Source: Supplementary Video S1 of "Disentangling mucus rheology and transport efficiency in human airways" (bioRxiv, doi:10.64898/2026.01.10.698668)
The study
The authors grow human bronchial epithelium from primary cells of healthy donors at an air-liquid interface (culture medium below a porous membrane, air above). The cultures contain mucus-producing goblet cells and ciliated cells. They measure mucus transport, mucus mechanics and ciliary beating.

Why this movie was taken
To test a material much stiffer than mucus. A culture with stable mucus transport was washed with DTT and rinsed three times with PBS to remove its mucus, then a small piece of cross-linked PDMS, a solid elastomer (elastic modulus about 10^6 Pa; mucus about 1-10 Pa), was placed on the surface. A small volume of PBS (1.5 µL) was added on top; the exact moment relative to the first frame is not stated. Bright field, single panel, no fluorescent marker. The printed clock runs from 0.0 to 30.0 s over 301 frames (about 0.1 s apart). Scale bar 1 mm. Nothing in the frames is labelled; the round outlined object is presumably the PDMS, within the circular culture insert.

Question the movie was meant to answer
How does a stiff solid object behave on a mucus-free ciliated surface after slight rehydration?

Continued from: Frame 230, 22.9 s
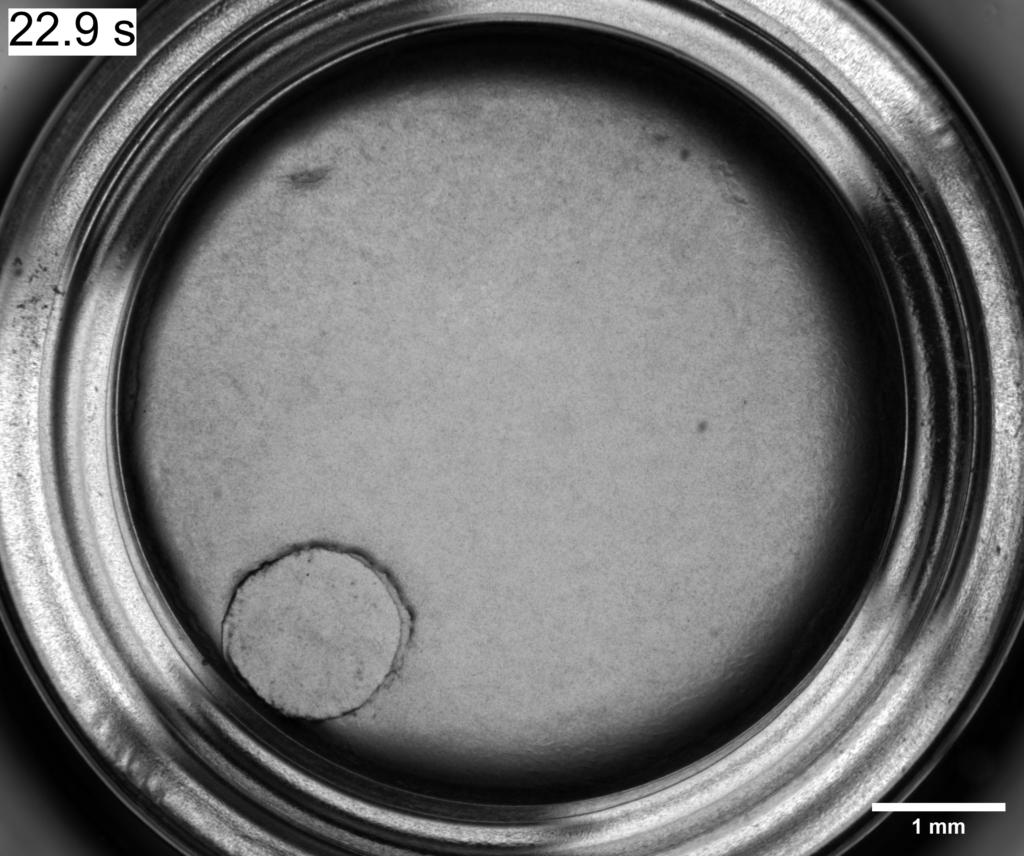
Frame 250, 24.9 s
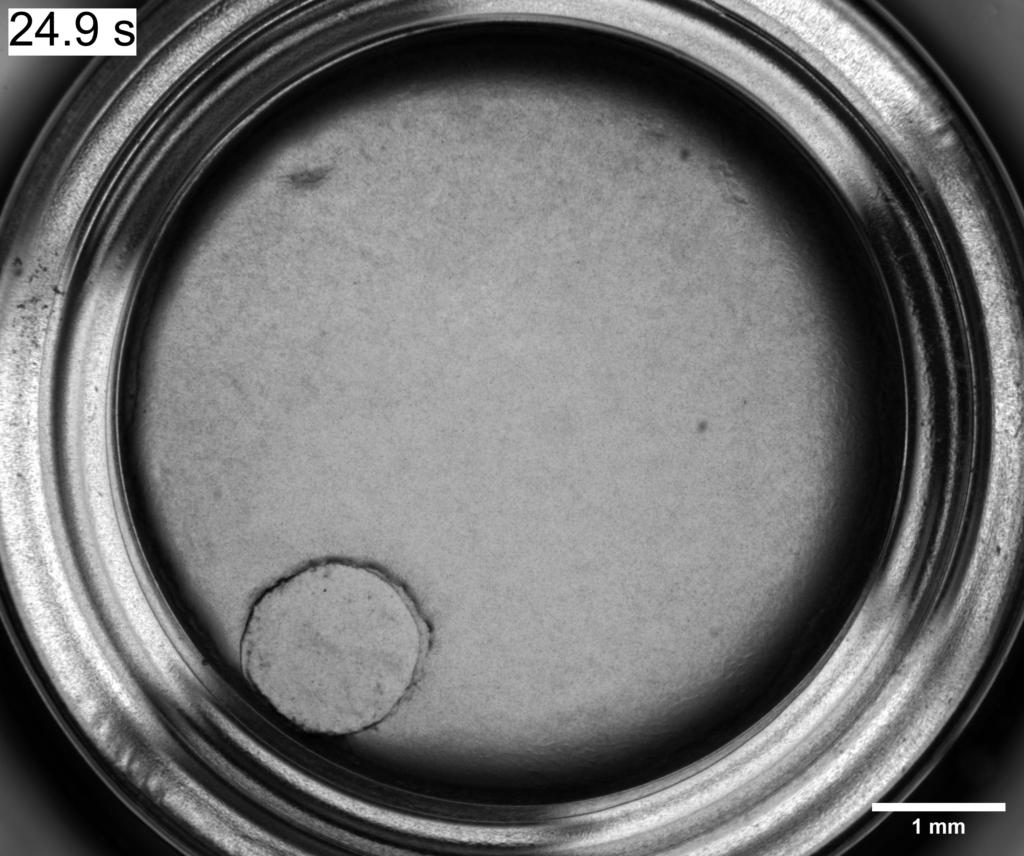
The epithelium keeps driving the PDMS disc counterclockwise along the wall, and the slowing I described has not continued. The disc slides about 0.18 mm in 2.0 s, near 90 µm/s against 75 before, in fairly even steps without a stall. The earlier slowing was therefore probably local, as contact drag or ciliary push varied from place to place, rather than progressive drying or exhaustion of the drive.

Its centre keeps its distance from the insert's centre, and its specks and rim knot keep their orientation to within a degree or two. Since about 19 s it has slid roughly 0.5 mm, over which slip-free rolling would have turned it by some 45° clockwise. A lubricated contact therefore still fits, with ciliary torque perhaps cancelled by wall drag.

Specks in the surface liquid still circle the off-centre core counterclockwise, near 600 µm/s well away from it and about 200 µm/s close in. Liquid thus still streams in the disc's direction along the margin. The movie cannot say how much of the push comes through that liquid and how much from ciliary contact beneath the disc.

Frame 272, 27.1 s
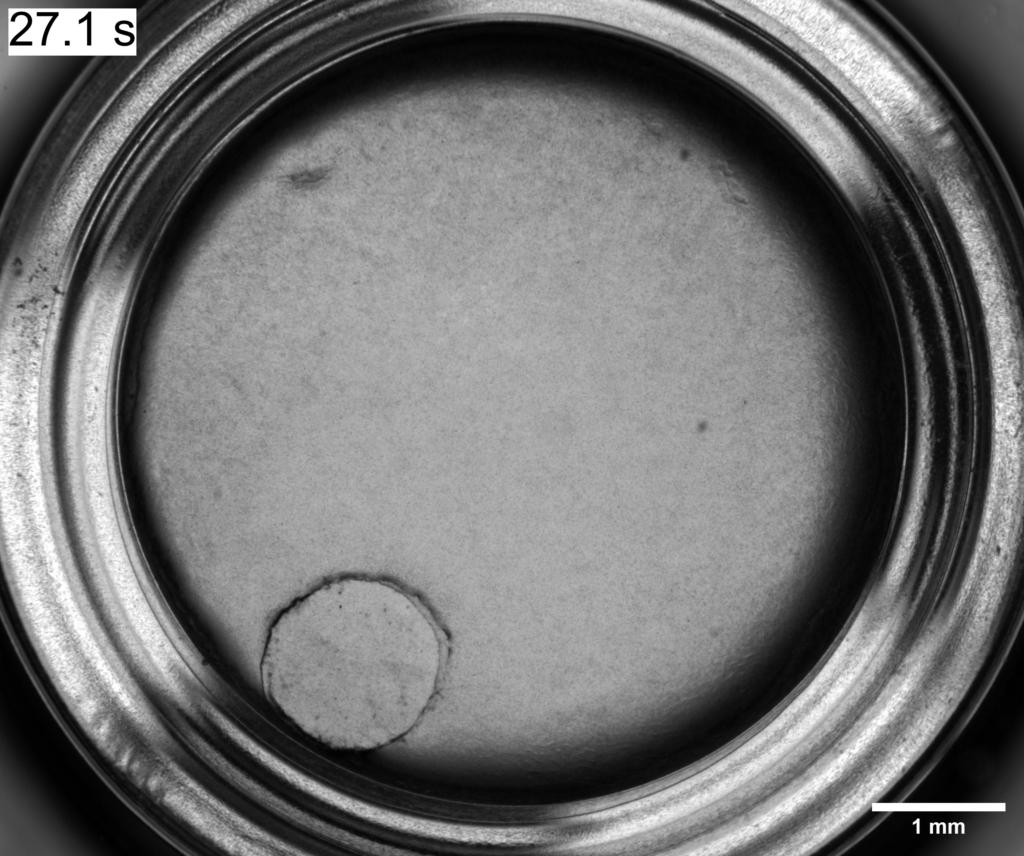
The epithelium keeps driving the PDMS disc along the wall at an almost unchanged pace, but its counterclockwise torque may no longer be fully cancelled. The disc slides about 0.19 mm in 2.2 s, near 90 µm/s in fairly even steps, with its centre still at the same distance from the insert's centre. This supports my view that the earlier slowing was local.

Its top speck and rim knot turn together by about 4–5° counterclockwise, gradually but above measurement error. The wall-facing flank therefore crosses the cells near 110 µm/s and the inner flank near 65. Rolling along the wall would give the opposite spin, so wall grip has probably eased a little, or beating beneath the outer flank is stronger here.

The disc also travels about 5° around the insert, so it nearly keeps the same face to the wall, as an object carried by a counterclockwise stream would. That stream is visible: specks in the margin liquid run counterclockwise at about 400 µm/s, four to five times faster than the disc. Cilia probably drive it, and the slower disc must still be restrained by the wall or the cells beneath.

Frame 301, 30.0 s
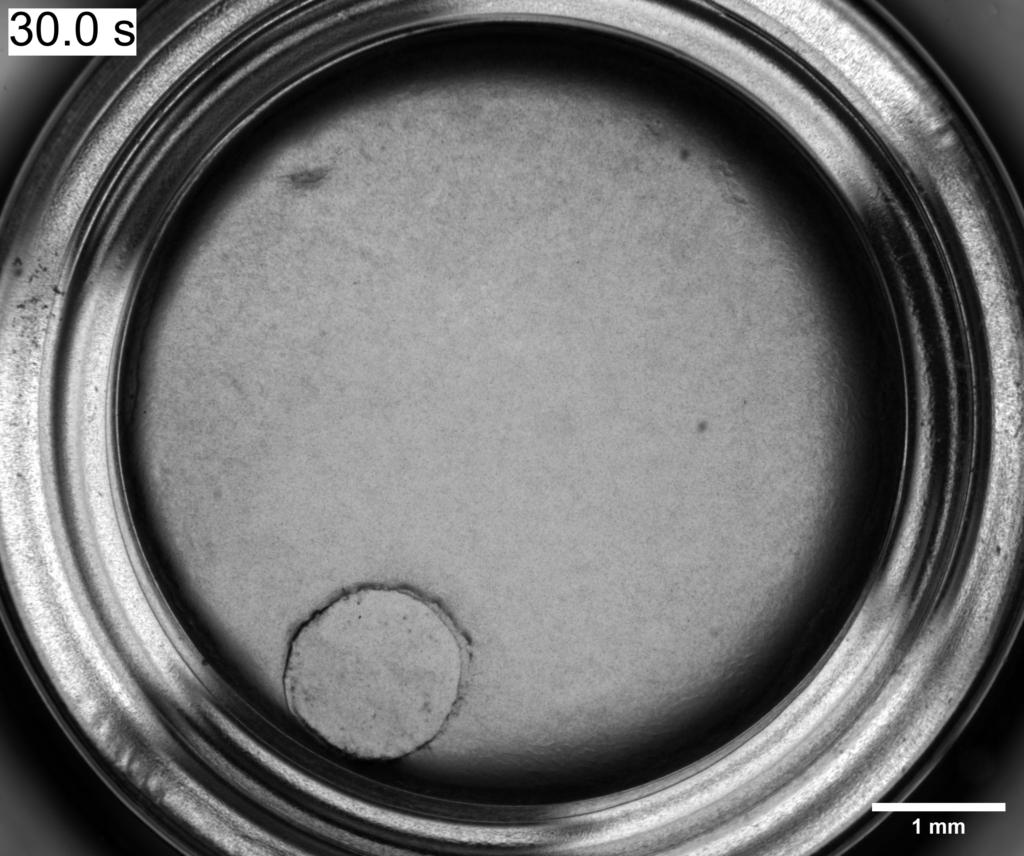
The epithelium still pushes the PDMS disc counterclockwise along the wall, but the disc is slower again. It slides about 0.18 mm in 2.9 s, near 60 µm/s against 90 before, in small, even steps without a stall. The earlier dip recovered, so this may be another patch of higher contact drag or weaker beating. Specks in the liquid away from the core run at about 530 µm/s, against roughly 640 at 19 s, so the swirl itself may also be fading slightly, though different specks were followed.

The disc's top speck and rim knot turn by another 2–3° counterclockwise, less than its 5° travel around the insert. Together with the previous turn this makes about 7°, so the small spin is probably real, and transport is slightly faster at the wall-facing flank.

Over 30 s the disc has covered about 4.3 mm with no visible change of shape. A rehydrated, washed surface can thus carry a stiff solid, so transport does not require a mucus-soft cargo. Liquid circulates over the whole sheet in the same sense, for far longer than a leftover PBS flow could last, so sustained ciliary beating is the likeliest motor. Without resolved cilia or a ciliary block, direct contact and push through the liquid cannot be separated.

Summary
Ciliated cells in a confluent airway epithelium normally push a soft mucin gel that goblet cells secrete. Here that gel had been washed off, and a rigid PDMS disc about 1.3 mm across took its place. A stiff body cannot deform under thousands of separate pushes, so it sums them into travel and spin.

Faint specks in the surface liquid show a counterclockwise swirl over the whole insert from start to end. Its core lies well off-centre, and the liquid runs at about 200 µm/s near the core and 500–750 µm/s farther out. The disc followed this swirl more slowly, crossing the sheet at 150–190 µm/s. It turned counterclockwise at first, stopped turning by about 8 s, turned back about 7° by 12 s, then spun counterclockwise again. At 17–18 s it reached 210–225 µm/s beside the wall. By 19.1 s outward motion had stopped, and it slid counterclockwise along the edge at 60–105 µm/s until 30.0 s.

In all it travelled about 4.3 mm and turned a net 115° or so without visible change of shape. Sustained ciliary beating is the likeliest motor, acting by tip contact or through the liquid, although cilia were not resolved.

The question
The movie answers it largely. After slight rehydration, a stiff solid on this washed surface is not stuck: it is carried continuously as one rigid body, in the direction of the swirl beneath and around it. The frames at 0.0, 9.2 and 15.5 s show it crossing the sheet, and those at 19.1 and 30.0 s show slower sliding along the wall. Transport therefore does not require a mucus-soft cargo.

The circling liquid is unlikely to be left over from adding PBS, because a film tens of micrometres deep would stop within milliseconds. In other washed cultures, similar bead swirls lie over circularly ordered cilia (PMC5799192). Still, no ciliary block is shown, so the motor is inferred. The movie does not show that PBS is necessary, because there is no sequence before PBS was added, and the specks show that some debris or mucus fragments may remain.

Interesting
1. The disc follows an off-centre counterclockwise swirl but at about a third of the outer liquid's speed. The swirl is certain; why the disc lags is not. It may average over the slow core, or drag on the cilia beneath. Discs of several sizes, and beads tracked at different depths, would separate these.

2. The spin vanishes and briefly reverses in mid-path, although the liquid beside the disc still favours counterclockwise turning. I am fairly sure of the reversal, less of its cause; cilia or grip beneath the disc probably oppose the liquid there. Replacing the same disc at new orientations, and mapping beat direction beneath it, would separate tissue patterns from a ragged rim.

3. At the wall the disc's speed halves while liquid elsewhere still runs at about 600 µm/s, so the braking is mainly local. It slides instead of rolling, suggesting a lubricated contact. Sliding is certain, but the force balance is a guess. Side-view imaging of the film and different PBS volumes could test it.

